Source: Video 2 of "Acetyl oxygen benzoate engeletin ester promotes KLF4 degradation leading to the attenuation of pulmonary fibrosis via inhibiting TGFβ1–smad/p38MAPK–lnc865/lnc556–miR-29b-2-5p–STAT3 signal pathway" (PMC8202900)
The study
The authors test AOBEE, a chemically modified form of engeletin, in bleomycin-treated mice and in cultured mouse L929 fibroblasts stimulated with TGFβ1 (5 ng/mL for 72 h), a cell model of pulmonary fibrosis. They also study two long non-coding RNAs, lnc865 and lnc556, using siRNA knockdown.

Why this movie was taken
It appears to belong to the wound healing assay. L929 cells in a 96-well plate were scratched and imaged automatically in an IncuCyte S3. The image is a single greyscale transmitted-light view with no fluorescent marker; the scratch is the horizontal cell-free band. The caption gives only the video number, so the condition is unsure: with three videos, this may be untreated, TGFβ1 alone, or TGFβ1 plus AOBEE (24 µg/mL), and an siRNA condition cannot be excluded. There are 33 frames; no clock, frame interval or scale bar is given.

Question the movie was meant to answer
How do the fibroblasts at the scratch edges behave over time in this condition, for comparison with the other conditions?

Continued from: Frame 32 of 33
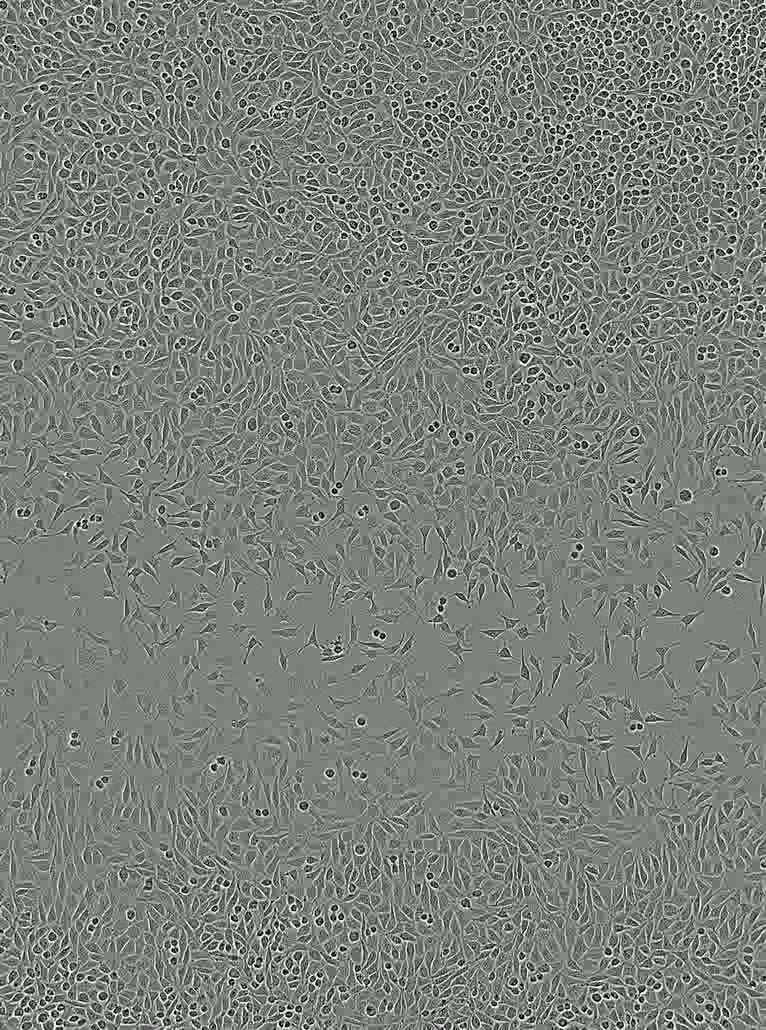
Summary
L929 fibroblasts close this wound by loose individual crawling combined with division, without forming a joined front. At frame 1 the gap is almost empty and many edge cells lie along the cut. By frame 5 the margins are ragged as single cells polarise and leave. The originally empty band then gains cells steadily, from about 10 at frame 1 to 120 at frame 7, 325 at frame 17 and 765 at frame 32, while its middle stays nearly empty until about frame 12. Early cells come mainly from the edges, because few round cells are seen in the gap. Division within the gap is visible from frames 7–9: a spread cell rounds up, becomes a pair, and its daughters respread and separate, often within one or two frames. By frame 20 about twenty cells or pairs in the band are dividing at once, similar to its net gain per frame, so division there could supply most new cells. Isolated gap cells hold a heading for several frames, but often along the wound, so bridges such as the one at frame 14 dissolve. One end fills late mainly because the scratch was wider there; its edges advance as far as the others. By frame 32 scattered cells span the gap, but its centre is not confluent, while the sheets behind are crowded. Frame 33 repeats frame 32.

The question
The movie answers the question partly. It shows that edge fibroblasts disperse as individuals (frames 5–13), move persistently but with little inward bias (frames 3–13), multiply in the gap (most clearly frames 19–32) and leave it populated but not confluent (frame 32). The total number of cells in view rises about 2.4-fold, so wound confluence measures proliferation as well as motility; recolonised area in this kind of assay does not separate the two (PMC4506581). A few early gap cells probably settled there without crawling in.

Against the paper's two other videos, this wound closes least: by frame 32 cells and their halos cover about 80% of it, against about 96% in Video 1 and 100% in Video 3. But Video 3, the fastest, starts with a sheet about 1.7 times as dense as this one, and Video 1 with one about 1.2 times as dense, so the order follows starting density and cannot be read as a treatment effect. Conditions, frame interval and scale are unknown, so no effect of TGFβ1, AOBEE or siRNA can be judged. Nothing here identifies myofibroblast conversion.

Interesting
Neighbouring cells round up together somewhat more often than chance: over frames 15–32, close pairs of dividing sites are about 1.2–1.3 times as common as among randomly chosen cells. They may be sisters or cousins with inherited cell-cycle timing, but local density or uneven image quality could contribute. Lineage tracking with a FUCCI cell-cycle reporter would test it.

Crowding does not visibly stop division. The upper sheet roughly doubles its cells, which change from spindle-shaped (frame 1) to short and angular (frame 13), and its densest corner is packed with round bodies by frame 32. This could mean weak contact inhibition, though some cells may be piled up or poorly attached. I am moderately sure; EdU, phospho-histone H3 and YAP staining against local density, with a death dye, would separate these.

The granular clump in the upper sheet has a traceable history. It is a large flat granular cell from frame 1 to about frame 12, a small bright lobed body at frame 13, and a cluster of small round bodies from about frame 17. This fits one giant or vacuolated cell contracting and fragmenting, so it says little about wider death. A smaller granular body at the upper front (frame 27) and a three-way rounding in the gap that ends in ragged bodies (frames 31–32) may be other abnormal or failing cells. Caspase-3/7 and membrane-integrity dyes with a nuclear label would decide.

